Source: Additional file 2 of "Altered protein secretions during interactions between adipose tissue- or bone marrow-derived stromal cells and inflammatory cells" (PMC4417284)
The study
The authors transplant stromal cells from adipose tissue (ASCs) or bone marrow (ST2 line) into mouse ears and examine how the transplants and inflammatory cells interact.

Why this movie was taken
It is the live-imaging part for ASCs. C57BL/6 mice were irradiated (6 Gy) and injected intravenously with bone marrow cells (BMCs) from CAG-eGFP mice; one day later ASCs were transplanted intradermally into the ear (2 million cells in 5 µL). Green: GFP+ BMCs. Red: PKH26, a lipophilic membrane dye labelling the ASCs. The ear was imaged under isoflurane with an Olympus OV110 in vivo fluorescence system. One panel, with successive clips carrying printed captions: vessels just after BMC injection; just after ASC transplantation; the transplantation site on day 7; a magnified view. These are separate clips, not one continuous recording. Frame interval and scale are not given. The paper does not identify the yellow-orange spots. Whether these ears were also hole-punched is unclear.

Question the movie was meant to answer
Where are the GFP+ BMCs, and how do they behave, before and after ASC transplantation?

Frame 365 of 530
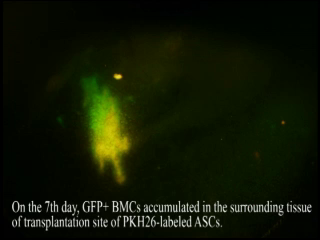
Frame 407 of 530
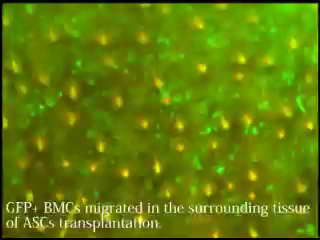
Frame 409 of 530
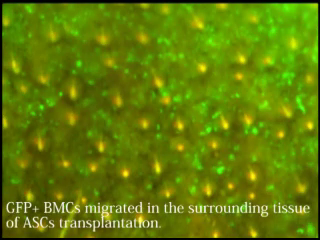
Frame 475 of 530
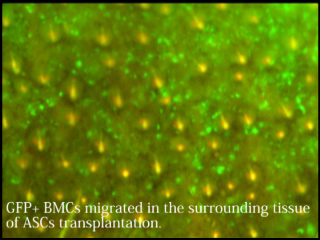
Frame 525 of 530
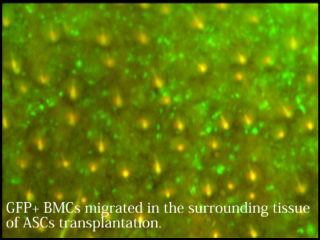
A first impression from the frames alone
A minority of GFP+ cells travel single file along merging, one-way lanes among mostly lodged neighbours. Seen: different cells reuse the same curved paths, all one way within a lane, and lanes from both sides lead to one row. The caption says the cells 'migrated in the surrounding tissue', but shared merging paths suggest movement inside conduits. Known: leukocytes crawl and roll in venules, and lymphatics carry them out of inflamed skin. Inference: these are collecting venules or lymphatics. If lymphatics, some marrow-derived cells would be leaving the site, not homing to the ASCs.

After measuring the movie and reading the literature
Marrow cells probably roll along venules near graft
In one magnified clip of skin around a stromal-cell graft, the 28 green marrow-derived cell tracks that visibly move lie on a thin network with shared one-way, merging paths, which most likely means white cells rolling in small veins rather than crawling through the tissue.

The tests that would decide this, a blood-vessel label, a lymphatic label and a clock, cannot be run on these files. What follows is seen motion plus an inferred vessel type.

Seen. The magnified ASC clip has about 20 true exposures, each repeated about six times, with drift of at most 0.04 px. A thin branching network of changing green light stands out from a still field. Of 41 tracks, 28 move 6 px or more, against some 258 static green peaks, an approximate count. In 9 of 9 pairs of tracks sharing a stretch, the cells go the same way (null 4.5, p=0.0024), though the pairs come from few stretches. Two lower-right feeders join, run up-left and left, and meet a rightward lane near (132,50), where cells leave upward. The far-left lane was not shown to join, and 'single file' is loose.

Fast cells are few. Six long streak-like runs lie on 7 lanes, against 9 on 122 displaced lanes, but three may be slow cells side by side. Two cells remain: an arch streak of 33-36 px, which runs about 10 px outside the slow cells and may lie in a neighbouring vessel, and one that appears to speed up from about 5 to 48 px per exposure. I therefore no longer claim that slow and fast cells share a lane here.

They do in the other movie, a punched ear without ASCs. A bright cell creeps down a dark vessel while the vessel's fluorescent texture moves faster the same way (correlation 0.52 at about -2.5 px per frame; strips beside it peak at 0.10 and 0.01 at zero speed). That is one cell in one vessel.

Inferred. Leukocytes rolling in venules explain one-way travel, merging and sudden acceleration (about 0.8). In 6 of 7 ASC lanes the red light is dimmer than alongside, in 1 it is brighter; an earlier pixel test was weak and no null was run. If 'real-time' and a scale from Fig. 1C are accepted, slow cells match published ear rolling. Lymphatic exit stays possible (about 0.1); direction relative to the graft is unknown.

The paper describes circulation in vessels and accumulation in tissue, with stained sections, but not rolling or direction in what I read. The moving cells therefore do not by themselves show tissue migration; static ones may well have left vessels. Cell type is untested. EGFP+ leukocytes rolling and leaving ear venules were filmed with labels before (PMC3581585), so the behaviour is already known.

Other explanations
Lymphatic outflow, about 0.1: shares convergence and one-way travel, and the lack of a clock or vessel marker leaves it open; speed jumps to 48 px per exposure (1 cell) and the sister movie's dark vessel count against it, but the latter is a different ear. Interstitial guidance along hair, nerve or collagen, about 0.05: 9 of 9 agreement and comets count against it. Arterioles or capillaries, about 0.05: the 2 junctions examined converge, but thin feeder lanes may be capillaries. Drift, splicing or compression artefact, below 0.01: drift at most 0.04 px, hairs fixed; repeated and blended frames distort timing, not paths.

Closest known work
Nearest, opened (passages): PMC3581585, transfused EGFP+ leukocytes roll, transmigrate and crawl in labelled venules of mouse ear dermis; same cells and place, but surgically exposed skin, anaphylatoxin stimulus and no graft. Opened (passages): PMC10145854, rolling 19.5 um/s in ear-lobe venules; no graft or GFP chimera. Opened (passages and search abstract): PMC6440485, T cells and dendritic cells arrest or cluster in lymphatic capillaries of inflamed ear skin; supports the lymphatic rival in principle. Abstracts only: PMC7700516 (ear-lobe rolling in diabetes) and PMC5347029 (neutrophils crawling in cremaster lymphatics). Left as new: only that it is visible in a movie captioned as tissue migration near an ASC graft.

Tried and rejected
My first claim that slow cells and comets share the same ASC-clip lane: withdrawn, as the arch comet runs about 10 px outside the slow tracks. Counting all 6 long runs as comets: rejected, 3 may be slow cells side by side. Lane darkness as proof: weak pixelwise, 6 of 7 lanes by profile but without a null. Clip 1 as a positive control for motion in dark vessels (-9.5 against 0.2): confounded by frame shake. Per-video-frame speeds: rejected because frames repeat. Not testable: graft-relative direction (graft position in the clip unknown), sham ears.

